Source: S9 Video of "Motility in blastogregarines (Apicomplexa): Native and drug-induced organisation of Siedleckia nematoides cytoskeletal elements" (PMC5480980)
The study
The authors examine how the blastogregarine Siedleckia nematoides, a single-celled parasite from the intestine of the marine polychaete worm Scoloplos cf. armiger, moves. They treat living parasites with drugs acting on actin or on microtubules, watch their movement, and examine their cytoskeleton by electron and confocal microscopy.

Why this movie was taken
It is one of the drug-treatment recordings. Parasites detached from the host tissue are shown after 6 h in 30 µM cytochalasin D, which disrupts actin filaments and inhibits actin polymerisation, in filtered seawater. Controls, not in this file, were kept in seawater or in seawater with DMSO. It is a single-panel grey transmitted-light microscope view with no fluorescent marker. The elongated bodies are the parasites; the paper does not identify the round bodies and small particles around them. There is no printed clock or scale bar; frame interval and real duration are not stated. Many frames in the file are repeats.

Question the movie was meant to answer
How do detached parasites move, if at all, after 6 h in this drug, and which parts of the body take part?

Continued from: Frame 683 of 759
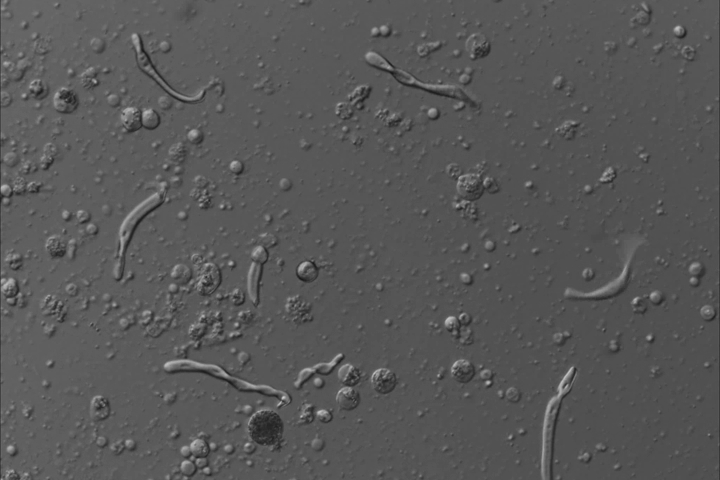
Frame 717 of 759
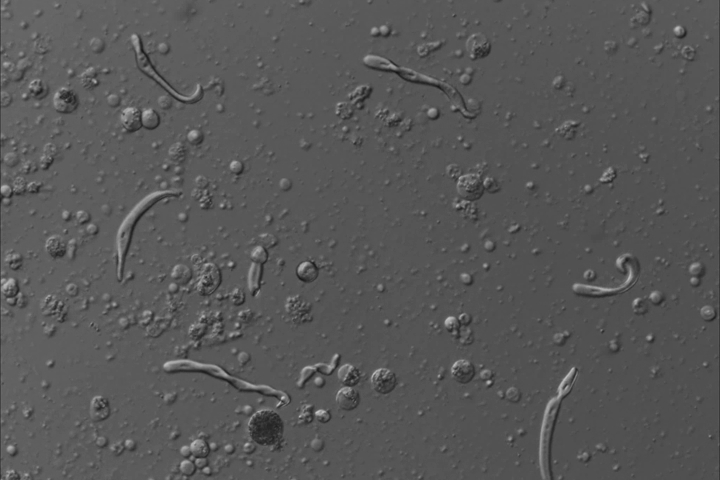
The right-hand parasite repeats its switch from unbending to bending in cytochalasin D with the same order as in the cycle just before. Its blunt far half narrows as the body reaches its straightest, then broadens again as the opposite tip turns back and tightens into a hook, fast at first and then slower. This recurrence strengthens the link between roll and the switch in this cell, as if sets of subpellicular microtubules slid in turn, although rotation of the whole flattened body remains possible. Its open pose has again turned in the same sense, now about 120° from its first reopening, while the middle of the body has moved only about a fifth of a body length; one-sided strokes probably swivel a free cell rather than propel it.

The upper-middle cell, just released, gradually arches the same end again until its tip begins to hook. The upper-left cell deepens its reversed bend slowly, so that bend is sustained rather than a brief overshoot. The left-hand cell lengthens its upper tip into a smooth bow while its lower end narrows, probably by rolling. The small cell draws in its free end, and the crumpled cell turns its tip up. The long wavy cell stays still, and none clearly glides.

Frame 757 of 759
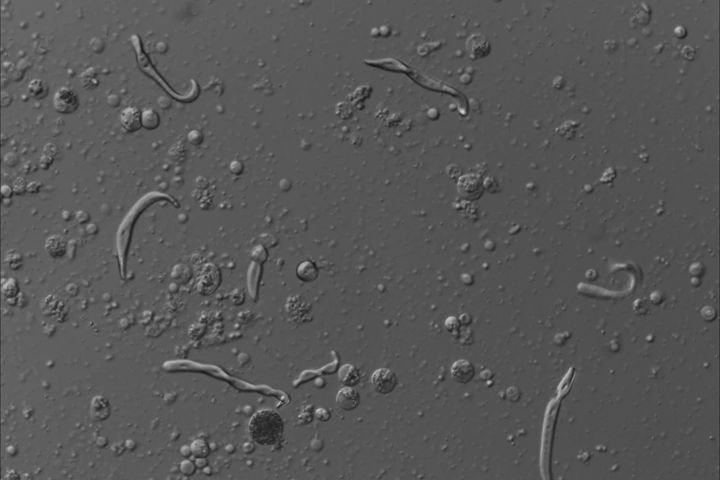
The right-hand parasite holds its hook for most of this interval, then loosens it late, with its end and part of its body blurring as they leave the focal plane. Its far half stays blunt, so roll is again not needed to begin unbending in cytochalasin D. The slow hold and late opening still fit bending force that wanes before recoil or opposing sliding takes over.

The upper-middle cell loses the small outward kink at its tip and bends that end along its arch; the kink I took for the start of a hook was therefore temporary. Its opposite end narrows to a point only late, so bending and roll recur together here, with roll lagging. The left-hand cell turns its upper tip downward, the upper-left deepens its hook slightly, and the small and crumpled cells lengthen.

The long wavy cell stays still. Across the movie, cells bend, mainly at their ends, without clear gliding, consistent with microtubule-based force, though residual actin is not excluded.

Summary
Siedleckia normally anchors its front end in the worm's gut while the rest of the body sways. After 6 h in cytochalasin D, most of these detached parasites still bend repeatedly, mainly near one end. The right-hand cell is most active: it hooks by frame 47, opens by 81, coils again by 121 and continues to the end. Its openings are rhythmic, eight sweeps between 81 and 689 spaced 80–96 file frames apart and a ninth starting at 757. In each cycle it holds the coil, opens quickly, then rebends from the tip with little pause. Other cells change sides: the upper-left cell hooks alternately one way and the other (about 179, 309, 470, 615, 757), the left-hand cell alternates a tip curled back (about 25, 205, 375, 535, 675) with a smooth arc, and the upper-middle cell bends both ways more slowly. The lower-right cell keeps arching and straightening throughout, with shallower arches later; the long wavy cell stays fixed. Known subpellicular microtubules could carry the force, but none is visible here. Timing is relative, because the file repeats images and real duration is unknown.

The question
The movie answers it partly. It shows clearly that treated parasites bend, coil, straighten and probably roll (47, 81, 201, 235, 365, 587, 683). The ends take the largest part, while the opposite half usually stays straighter but may narrow or broaden; sometimes the whole body arcs. No cell clearly glides. The right-hand cell instead turns on the spot, by about 120° between its open poses at 93 and 689, while its middle moves about a fifth of a body length. The paper's seawater recording also shows detached cells folding and twisting in place without clear gliding, often through more of the body, so absence of gliding is not by itself a drug effect. The speeds cannot be compared, so this movie does not show whether the drug slowed bending, or whether actin was fully disrupted. Elsewhere, cytochalasin B stopped gliding of Eimeria sporozoites while bending was only slightly reduced (PMC3849649). Persistent bending is consistent with microtubule-based force but does not prove it. Front and rear ends cannot be assigned confidently.

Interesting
1. The right-hand cell coils the same end toward the same side every cycle and turns a little further the same way each time, whereas the cells that change sides keep their orientation. One-sided strokes may add up to rotation while alternating strokes cancel. I am confident of the pattern, less of the cause, since rolling could mimic reversal and debris may hold some ends. Marking the front end and imaging in three dimensions would test this.

2. The right-hand cell's far half narrows near its straightest in most cycles, then broadens (263, 429, 513, 599, 689, but not 173), and the left-hand cell's lower end forms a paddle when its upper tip curls back (25, 195, 383, 689). Different microtubule groups might slide in turn, though whole-body rotation is equally possible. My confidence is low to moderate. Tracking surface beads while measuring curvature would separate these, and microtubule drugs would test the source.

3. The long wavy cell keeps its twisted shape from 1 to 757 while its neighbours move. It could be dead, stuck, immature or more drug-sensitive; its stillness is certain, the reason unknown. Viability dye, drug washout, and counts of still cells in DMSO controls would help.

